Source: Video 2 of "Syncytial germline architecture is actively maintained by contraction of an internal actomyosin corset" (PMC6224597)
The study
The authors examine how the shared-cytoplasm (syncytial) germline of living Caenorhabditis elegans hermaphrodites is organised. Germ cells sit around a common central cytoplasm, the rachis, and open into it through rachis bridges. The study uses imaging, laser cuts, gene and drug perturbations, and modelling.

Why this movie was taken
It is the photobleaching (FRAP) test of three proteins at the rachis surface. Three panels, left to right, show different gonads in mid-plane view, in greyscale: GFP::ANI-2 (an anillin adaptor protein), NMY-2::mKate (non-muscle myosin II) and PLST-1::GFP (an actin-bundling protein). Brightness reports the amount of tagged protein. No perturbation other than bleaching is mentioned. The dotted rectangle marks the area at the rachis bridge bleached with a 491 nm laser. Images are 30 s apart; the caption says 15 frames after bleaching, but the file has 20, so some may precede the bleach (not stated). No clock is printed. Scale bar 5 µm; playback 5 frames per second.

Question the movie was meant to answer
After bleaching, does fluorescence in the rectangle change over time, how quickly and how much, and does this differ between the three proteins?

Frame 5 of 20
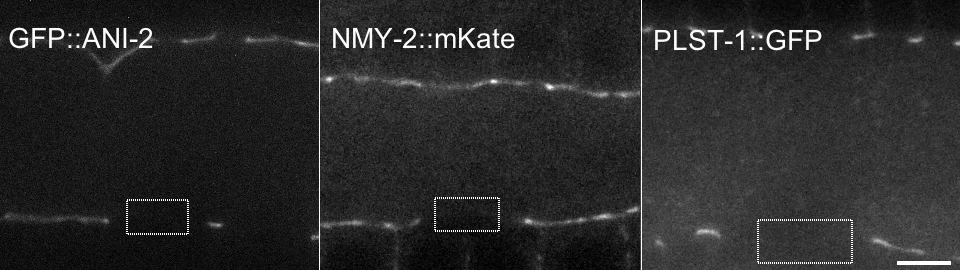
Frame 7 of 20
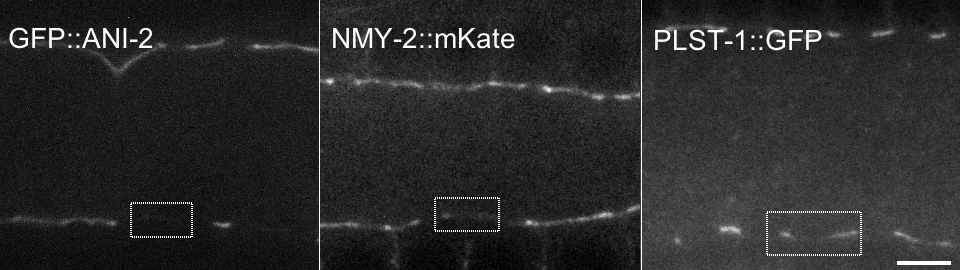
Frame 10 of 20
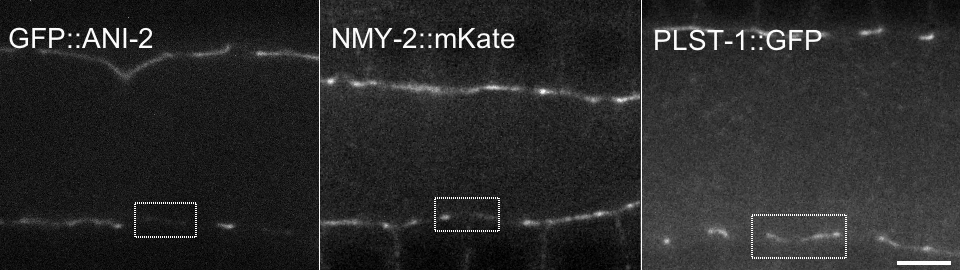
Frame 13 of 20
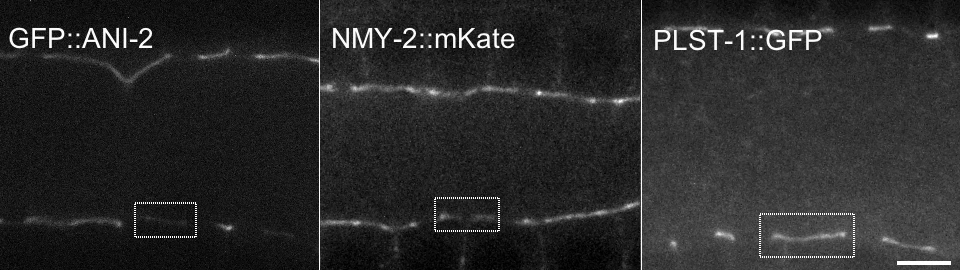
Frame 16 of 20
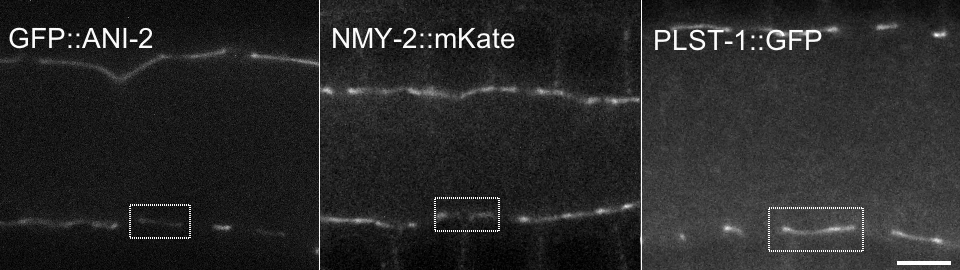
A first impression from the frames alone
The rachis seems to narrow slowly in all three gonads during recovery. Seen: judged by eye against the 5 µm bar, the two lining lines come closer by about 1 µm (roughly 5-10% of rachis width) between the early and last frames in each gonad. In the ANI-2 gonad the spacing looks steady through the bleach and then falls until about frame 13, before levelling. This goes beyond the notes, which say only that there was no recoil or widening and treat the motion as drift. Established: the corset is contractile and pulls inward. Inference: the common cytoplasm may be losing volume, the corset may be tightening, or the worm may be responding to mounting or light. The main rival is the focal plane leaving the mid-plane of a tube, which also shortens the chord.

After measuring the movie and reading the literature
Worm germline tube looks narrower; cause undetermined
In a photobleaching movie of three living worm gonads, the two walls of the central cytoplasmic channel come about 8% closer over 7.5 minutes in two gonads but not steadily in the third, and without depth images a real narrowing cannot be told from the view sliding off the middle of the tube.

The rachis is the shared cytoplasmic channel of the worm germline, lined by a contractile actomyosin corset. The first reader saw its walls draw together by about 1 µm in all three gonads during recovery from photobleaching. The test that would settle the cause, depth images over time, cannot be run on this file.

The approach is real in the pixels in 2 of 3 gonads. In the ANI-2 gonad the distance is 17.2 µm before bleaching, falls to 15.8 µm by frame 13, then levels (-8.0%). In the NMY-2 gonad it falls more slowly from 12.5 to 11.5 µm (-8.4%). Frame-to-frame scatter is about 0.1 µm. The unbleached wall moves most. In the PLST-1 gonad the width dips, recovers and dips again, ending 3% lower, and partly follows the gonad's sideways sliding (r = -0.79; detrended -0.69; frame to frame only -0.48).

Whether the channel shrinks is untested. A plane sliding off the middle of a tube also shortens the wall-to-wall distance; 1.2-3.4 µm would be enough, on the scale of the authors' 4 µm stack. The tissue in view changes: the pattern along the walls, stable before and just after bleaching, drifts away as width falls in 5 of 5 stretches, down to chance in the NMY-2 top wall, and added noise cannot explain it. New membranes and a new contour appear. NMY-2 walls thicken slightly in 2 of 3 stretches, near what tilt predicts.

Several measurements speak against this. ANI-2 walls do not thicken; its top pattern is well kept; its bottom pattern partly returns while the width stays low; a pattern jump brings no width change. Pattern and width share a trend but not step-by-step changes. I therefore put a changed section at about 55%, real narrowing at 30%, body movement alone at 12%, and the bleach as cause under 3%: only four pre-bleach frames exist and no unbleached control.

None of 5 other movies opened is a clean test. Movie 4 shows slight convergence after a laser cut; a cyk-1 mutant's nuclear rows stay within error.

The paper reports only recovery, and Supplementary Fig. 1 crops later times to one wall. The nearest paper opened, PMC10112912, compares rachis width between genotypes. I found no report of minutes-scale narrowing, in a limited search. The existing stacks of ten gonads per protein could settle it.

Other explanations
Real narrowing (corset tightening, volume loss, mounting or levamisole), about 30%; strongest in ANI-2. For: smooth, far above scatter, walls not thickened, landmarks survive. Against: 2 of 3 gonads only; different kinetics; no depth, no outer edge, no unbleached control.
Body bending or axial sliding alone, about 12%. For: PLST-1 width follows sideways shift (detrended r = -0.69), though weakly step by step (-0.48). Against: ANI-2 width is unrelated to it (r = -0.20).
Bleach-triggered contraction, under 3%. For: the ANI-2 fall starts at frame 6. Against: the unbleached wall moves most in 2 of 3; PLST-1 does not follow; no control.
Measurement noise or display scaling: rejected for ANI-2 and NMY-2 by two methods.

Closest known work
Nearest: PMC10112912 (opened, passages): cap-1 knockdown constricts the rachis through myosin and Rho kinase, same levamisole mounting and five-slice FRAP; compares genotypes, not one gonad over minutes.
PMC6224597 (source, opened, passages): narrower rachis with mel-11, gck-1 or ccm-3 knockdown, wider with less myosin; chronic comparison.
PMC11376560 (opened, passages): rachis-bridge constriction sets germ cell size, tracked every 7.5 min for 12 h; not channel width.
PMC8548275 (opened, passages): rachis flux treated at steady state.
PMC3536676 (abstract only): immobilisation to avoid movement artefacts.
Left as new: only the unexplained minutes-scale approach of the walls in 2 of 3 gonads.

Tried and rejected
First-pass tracking locked onto the text label and scale bar and gave a false PLST-1 widening; replaced by masked tracking and wall fits. PLST-1 top s2 and bottom dot lost their targets (minimum correlation 0.13 and 0.57). Wall thickness as a tilt test: mixed, slight thickening in 2 of 3 NMY-2 stretches, none in ANI-2; in PLST-1, bottom up and top down from few columns, uninformative. Slice-switch test at ANI-2 frames 13-14: pattern jump, no width step. Step-by-step pattern-width link: absent or weak in 5 of 5 stretches. Movies 3, 5 and 8 could not be measured.

